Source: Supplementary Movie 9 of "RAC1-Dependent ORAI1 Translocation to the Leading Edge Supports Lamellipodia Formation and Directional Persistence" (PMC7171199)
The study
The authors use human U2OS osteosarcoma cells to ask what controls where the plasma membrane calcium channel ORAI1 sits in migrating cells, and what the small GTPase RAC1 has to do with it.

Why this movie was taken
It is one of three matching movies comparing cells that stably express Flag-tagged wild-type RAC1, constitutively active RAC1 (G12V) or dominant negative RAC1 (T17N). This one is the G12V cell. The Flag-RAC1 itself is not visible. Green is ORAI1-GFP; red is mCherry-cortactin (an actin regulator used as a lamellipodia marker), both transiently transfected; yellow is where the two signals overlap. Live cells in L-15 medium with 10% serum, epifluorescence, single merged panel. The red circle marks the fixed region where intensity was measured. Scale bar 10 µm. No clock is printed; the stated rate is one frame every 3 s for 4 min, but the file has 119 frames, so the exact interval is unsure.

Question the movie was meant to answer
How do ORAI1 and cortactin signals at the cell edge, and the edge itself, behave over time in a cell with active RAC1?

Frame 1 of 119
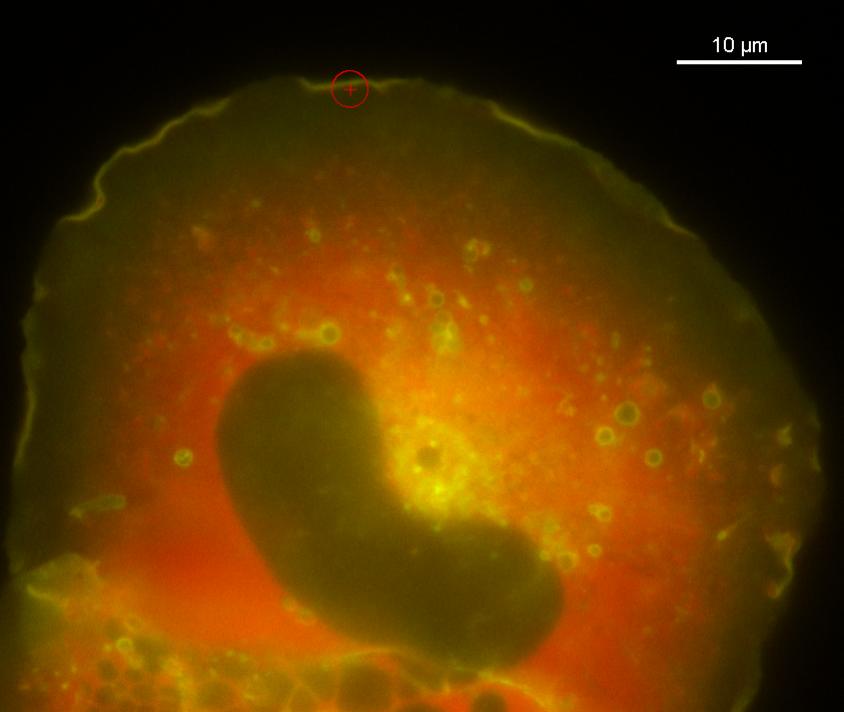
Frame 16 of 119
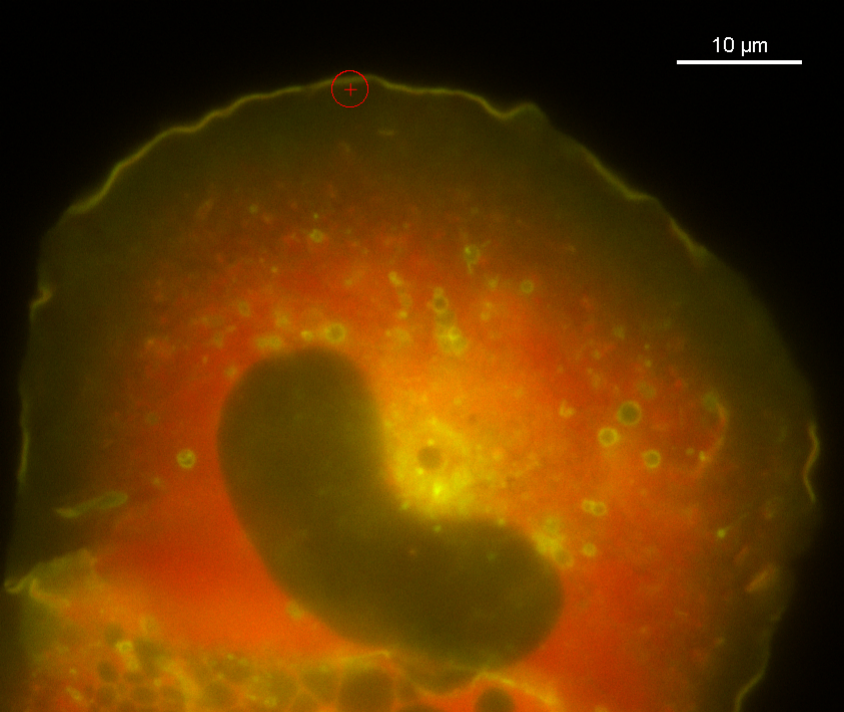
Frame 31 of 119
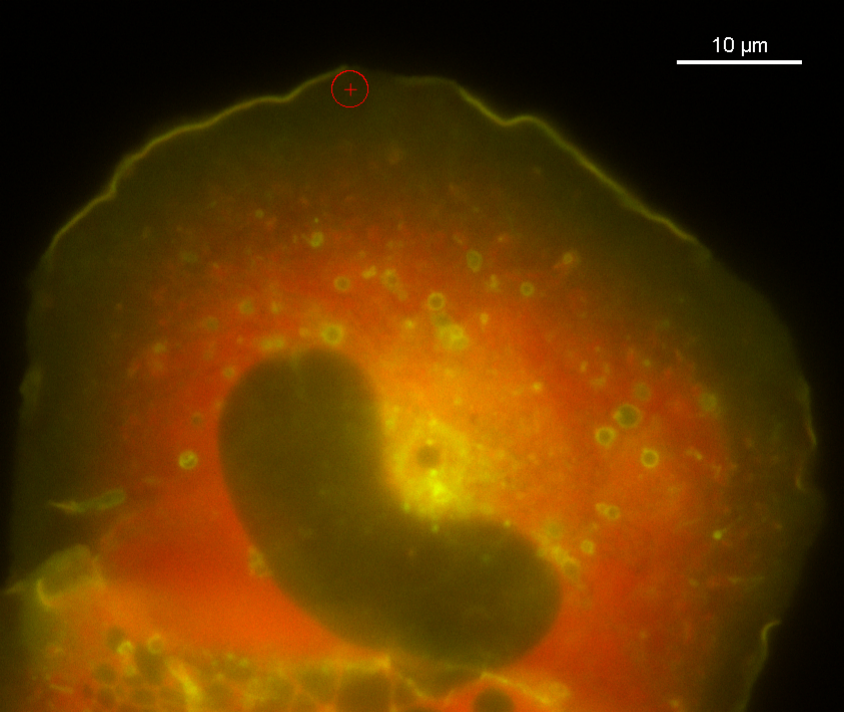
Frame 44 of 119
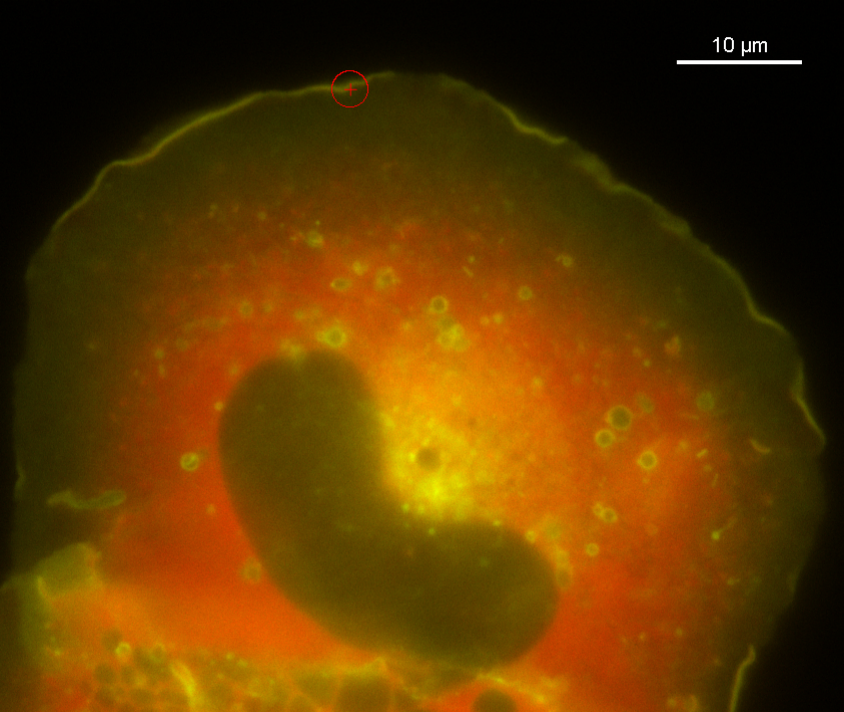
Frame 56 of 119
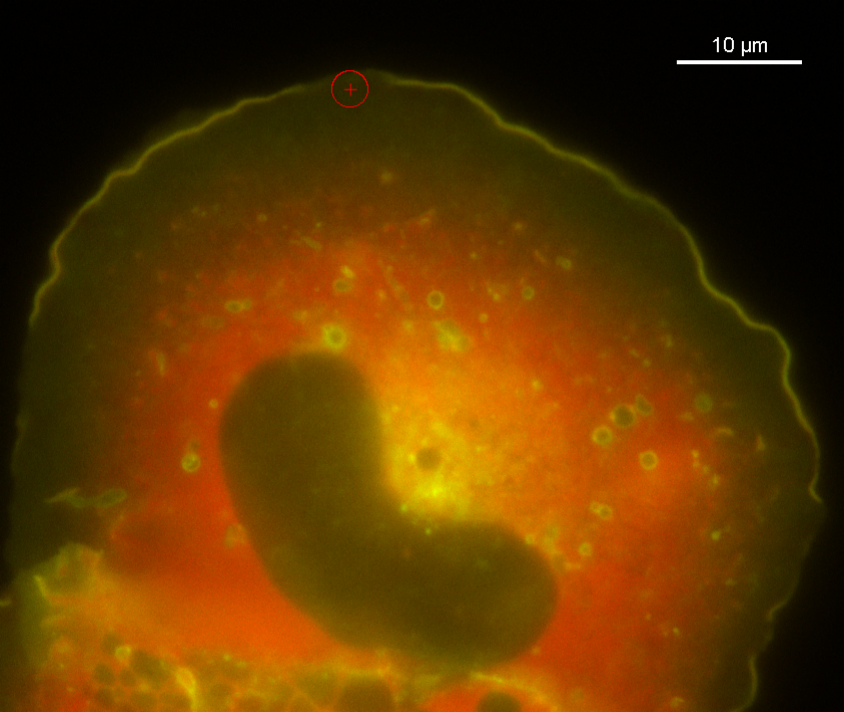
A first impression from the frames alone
ORAI1-cortactin bands mark the retracting or folded edge more than the advancing edge. Seen: lips that push out are dim in both markers (apex around frame 31, beside the circle around frame 70), and bands return as the same stretches fall back. Cortactin was used as a lamellipodia marker, so brightness might be expected to track protrusion. Inference: the bright line may report ruffle folding and doubled membrane rather than active extension or selective ORAI1 recruitment, which affects how edge intensity is interpreted.

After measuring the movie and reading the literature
Edge glow appears as the margin falls back
In two filmed cells the calcium channel ORAI1 and the actin regulator cortactin look bright at the margin when it falls back and dim when it pushes out; the bright line may be the thin edge crumpling or folding rather than extra protein arriving, but that cause is not tested.

What cannot be tested comes first. There is no passive membrane marker, no volume marker, no depth information and no raw intensity, so whether the bright line is a fold or recruited protein stays open.

What is seen is clear. Cortactin is usually taken to mark the pushing edge, so a bright cortactin-ORAI1 line would be expected where the cell advances. In this G12V cell, lips at their furthest extension are about as dim as the lamella behind them, and the bright line forms as the same stretch drops back. The green band falls in 30/33 outward excursions and rises in 53/59 inward ones. Velocity is followed about four frames later by the opposite change in brightness (r -0.50, null 0.18), for three edge definitions. The single wild-type RAC1 cell does the same: 35/35 and 46/46. The single dominant-negative cell has no such bands on the margin measured.

The first reader's wording needs one correction. Bands remain in 45% of fast-advancing and 70% of near-stationary samples, against 76% of fast-retracting ones. Brightness follows how far back the edge sits (r -0.66) more than whether it is retracting, and bright stretches weakly precede re-advance.

Why it brightens is inference. With display values taken as linear, signal summed across the margin barely changes as the edge moves: slopes 0.01-0.15 of that for a withdrawn flat sheet, below 0.5 in 58/59 retractions, while the dominant-negative margin gives 0.52-0.77. The material seems to be packed into the line. A dim sheet outside the line in one place and one similar line in the dominant-negative cell fit folding. But if the display is compressive, the slope turns negative (-0.26 to -1.02) and the line would gain signal, as recruitment predicts. The gamma is unknown, so I put geometry at about 65% and recruitment as main cause at about 20%.

The paper plots this signal in one fixed circle and calls it spiking. In the circle, three of four dips are outward excursions; the fourth is the edge leaving it. Figs 2, 3, 5, S6 and S7 show static peripheral enrichment and no membrane-marker control was seen. The paper's co-precipitation evidence does not rest on edge brightness. The nearest paper opened reports the same extending-dim, retracting-bright pattern for Rap2a, read as recruitment; topography mimicking enrichment is also published. What is new is this timing for ORAI1-cortactin, in two cells. A membrane marker imaged alongside ORAI1 would decide the cause.

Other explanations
(a) ORAI1-cortactin recruited to falling-back edges: about 20% as main cause, about 35% as an added component. For: gamma-corrected slopes go negative; G/R slightly higher in bands; Rap2a is reported to accumulate on retracting ruffles. Against: slope near zero if display is linear. The G/R rise is also expected if red carries more out-of-focus cytosol. Untested: needs a membrane marker.
(b) In-plane compaction or thickening without lifting: part of the 65% geometric class, not separable from folding here. The dim sheet outside the line favours lifting at that one place.
(c) Bands mark active protrusion: about 5%. Against: band falls in 30/33 and 35/35 protrusions. For: bands persist in 45% of fast-advancing samples and precede advance weakly.
(d) Focus drift, bleaching, threshold bias: about 5%. Against: out-of-phase sectors, three edge definitions, raw kymographs. Local height changes are not excluded and belong with the geometric reading.
(e) Green-to-red bleed-through: untestable in merged RGB; would remove point (2), not the green result.

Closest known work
Nearest: PMC12752515 (opened): GFP-Rap2a absent from extending ruffles, accumulating as they retract (10 cells, 60 ruffles). Same dynamic pattern; different protein and cell line, read as recruitment.
PMC5428229 (opened): same group, ORAI1-GFP/mCherry-cortactin in U2OS, co-localisation kept in protrusions and subsequent retractions. Same markers; passages read do not describe dim-out/bright-back.
PMC6679585 (opened): topology quantitatively explains apparent membrane enrichment in C. elegans zygotes; says ruffles and folds are affected too. Same principle.
PMC11217499 (opened): false clusters from membrane topography, corrected with DiI.
PMC5730206 (search opening only): IQGAP1 at retracting areas.
Left as new: the edge-position dependence of the ORAI1-cortactin line, measured in two cells (G12V, wild-type).

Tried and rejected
- Fixed grey threshold is pushed outwards by band halo; gradient edges replaced it, same sign. Gradient cut-off 1.0 jumped to halo late in the movie and was dropped.
- Circle with wrong centre, redone.
- Assumed Fig. 4's 290 s spans all 119 frames; dips fit about 3 s/frame instead.
- Near-conservation as proof of folding: withdrawn, because it fails under compressive display gamma.
- 'Not a G12V effect' as a general claim: withdrawn; only one wild-type cell was seen.

